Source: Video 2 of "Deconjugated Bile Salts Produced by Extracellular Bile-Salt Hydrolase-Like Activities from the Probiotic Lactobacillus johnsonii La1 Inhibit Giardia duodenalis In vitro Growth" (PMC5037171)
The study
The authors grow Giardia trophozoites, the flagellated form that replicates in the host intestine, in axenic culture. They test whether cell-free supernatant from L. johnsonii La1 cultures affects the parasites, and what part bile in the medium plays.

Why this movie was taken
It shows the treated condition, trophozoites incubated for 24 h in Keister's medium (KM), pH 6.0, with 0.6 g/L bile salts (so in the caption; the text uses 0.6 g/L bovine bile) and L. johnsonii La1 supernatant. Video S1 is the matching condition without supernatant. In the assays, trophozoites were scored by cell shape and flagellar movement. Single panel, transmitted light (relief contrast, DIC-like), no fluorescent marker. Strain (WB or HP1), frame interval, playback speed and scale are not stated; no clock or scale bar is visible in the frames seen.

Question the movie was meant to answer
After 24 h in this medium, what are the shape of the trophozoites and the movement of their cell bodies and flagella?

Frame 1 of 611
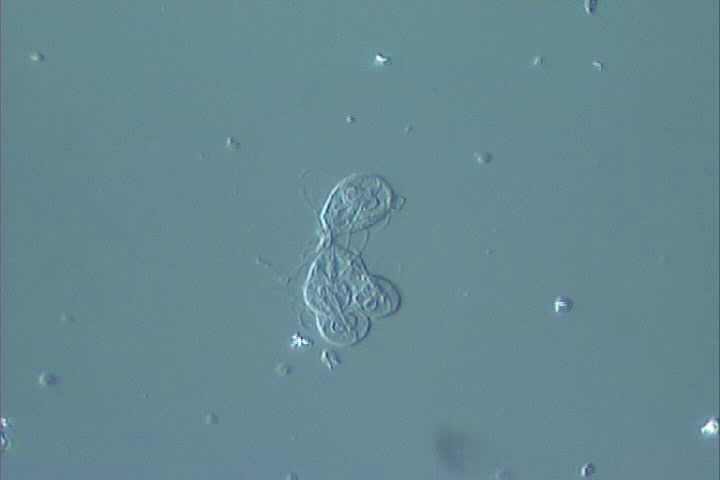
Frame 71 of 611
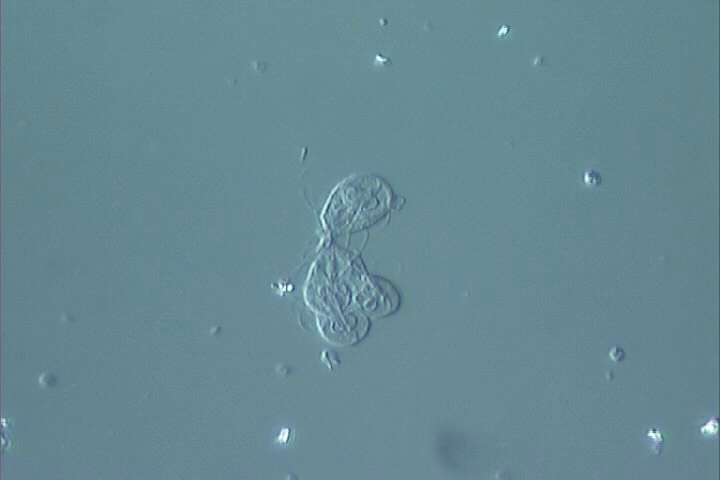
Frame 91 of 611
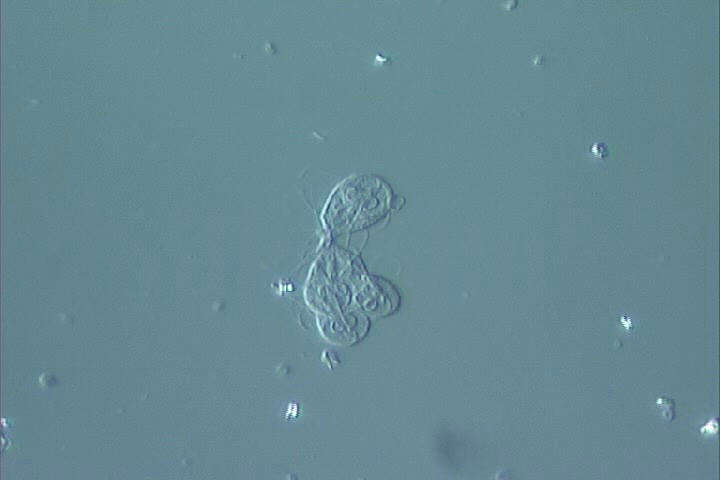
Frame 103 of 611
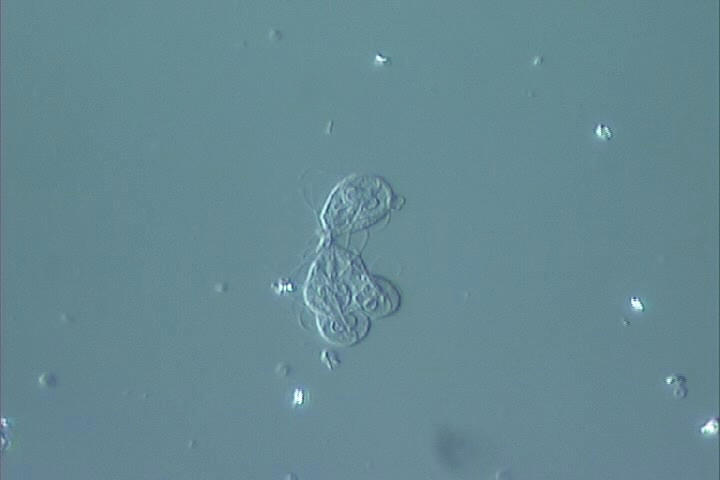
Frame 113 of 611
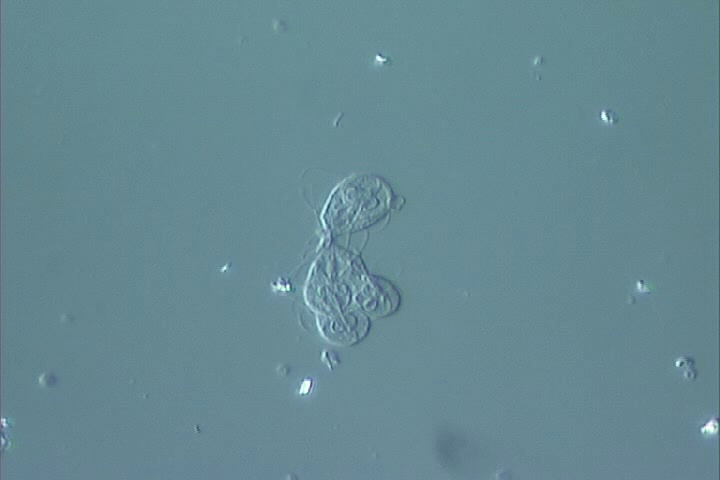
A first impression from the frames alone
Nuclei-like bodies and straight internal rods stand out sharply inside unbroken outlines, as in an extracted cytoskeleton. In every sampled frame the cells show crisp internal strands and curled or rounded bodies. Earlier notes record smooth, full cells in the untreated movie. Giardia axonemes run long courses through the cytoplasm, so losing soluble cytoplasm could expose them while the microtubule skeleton holds the shape. If so, an outline-based shape score would count dead, permeable cells as normal, and shape and viability would be uncoupled. Focus, flattening and contrast settings are alternatives.

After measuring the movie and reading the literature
Killed Giardia look emptied, skeleton still visible
In one clump of four motionless, treated Giardia, nuclei-like bodies and internal rods stand out unusually clearly, probably because the dead cells leak and have lost some contents, which fits the authors' own dye test although these very cells were never stained.

What could not be tested comes first. No dye, cytoplasmic marker, focus series or detergent-extracted reference exists for the cells in this film. Loss of cytoplasm, and the names nuclei and axonemes, are therefore inferences, and the count is one treated cluster of four cells against two untreated cells.

What is seen is clear. Untreated Giardia look like smooth, filled pears in all the positions they swing through. In the motionless treated cluster, paired round or curled bodies, rods and strands stand out in 4 of 4 cells. The cluster stays within 0.2 px and the pattern persists in the 306-frame mean, so it is not noise or drift.

Fine relief in the cell cores was 8.1-10.5 in the four treated cells and never above 3.5 and 4.4 in 73 frames of each untreated cell. Focus is the main worry, since relief rises with sharpness in the controls. In the ten frames where control B had outlines about as sharp as the treated cells, core relief was still only 2.9-4.4; control A never became that sharp. A sharp outline does not guarantee the same internal plane, so focus is weakened but not excluded.

Integrating relief along the shear direction gives a rough optical thickness that barely changes when the picture is blurred. Under one setting all four treated cells lie below every control frame; under three others only the two less covered cells do, while the other two overlap the control range. An earlier, more striking value for one cell was biased by its neighbours and is withdrawn. The ratio of relief to rim contrast does not separate the groups at all. Partial loss of contents is thus the best single reading, at about 0.65; rearrangement or flattening after death remains open.

That the cells are dead and probably leaky rests on the paper. Over 95% of parasites in bile plus supernatant took up propidium iodide, against under 5% in the other conditions. This was a population measurement, not of this film, and I read its text but could not see its plots.

The first reader's wider inference fails. The authors do not score outline alone: they require flagellar movement and use this film as their example of altered, dead parasites, and the score agrees with the dye. Nor are the outlines all normal. Figures 1, 2 and 6 show no cells.

The group's later paper reports perforated membranes, exposed interior and a surviving ventral disc after bile-salt hydrolase plus bile or deoxycholate (PMC5810305). The kind of damage is known; what remains is a live view of internal bodies kept in place in these four cells.

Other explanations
(1) Flattening or rearrangement of dead cell contents (coagulation, granularity) without much loss of mass: about 0.20. For: lowers thickness and puts structures in one plane; the optical-thickness drop is modest for two cells. Against: treated outlines (2,953 and 3,142 px) are not larger than the slightly dilated control masks (about 3,800-4,000 px), so simple spreading is not seen. 
(2) Focus or motion of live cells: about 0.10. For: controls move and change focus, core relief rises with outline sharpness in controls (correlation 0.90 and 0.66), and flagella have less contrast there (5-6 against 9.5-19). Against: focus-matched control-B frames still reach only 4.4 against 8.1 or more; the thickness measure is insensitive to blur. Limit: a sharp outline does not prove that the same internal plane is in focus. 
(3) Contrast setting: about 0.03. Backgrounds differ (129 against 111), but the result holds after dividing by background, and higher gain would raise, not lower, the thickness value. 
(4) Overlap of cells: about 0.02 for the relief; the upper cell overlaps little and shows it too.

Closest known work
PMC5810305 (opened, passages read; its Figure 5 image not seen) is nearest: same group and parasite; bile-salt hydrolase with bovine bile, or deoxycholate, 16 h; SEM shows protrusions, perforations, 'disruption of plasma membrane exposing cell interior', ventral disc still observable. Same: perforated trophozoites with part of the skeleton kept. Differs: fixed SEM, recombinant enzyme, median body disrupted. Left as new: only the live relief-contrast view of retained nuclei-like bodies and rods in unfixed cells. 
PMC5037171 (source, passages read): dye uptake and dead score. 
PMC3439489 (passages read): Triton X-100 cytoskeletons; long cytoplasmic axonemes (4.6-14.8 micrometres); no bile. 
PMC5809405 (passages read): killing scored by flagellar mobility; no such morphology in those passages. 
PMC11951713 (passages read): TEM of bacteria only.

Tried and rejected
First masks were mis-drawn or joined cells; discarded. One run printed nothing; repeated. At 6 px inset the rim and bright tail contaminated control B (maximum 9.7, equal to the treated upper cell); inset raised to 11 px. The lower-left thickness of 83 was biased by neighbours; replaced. Relief-to-rim ratio did not separate the groups. Relief-to-shading ratio separated them (treated 0.28-1.85, control maxima 0.14 and 0.18), but for the two partly covered cells (0.28, 0.37) it is weak because their shading is high. Flagellar contrast failed as a gain standard because of beating and focus. The claim that a shape score would count these cells as normal was rejected.

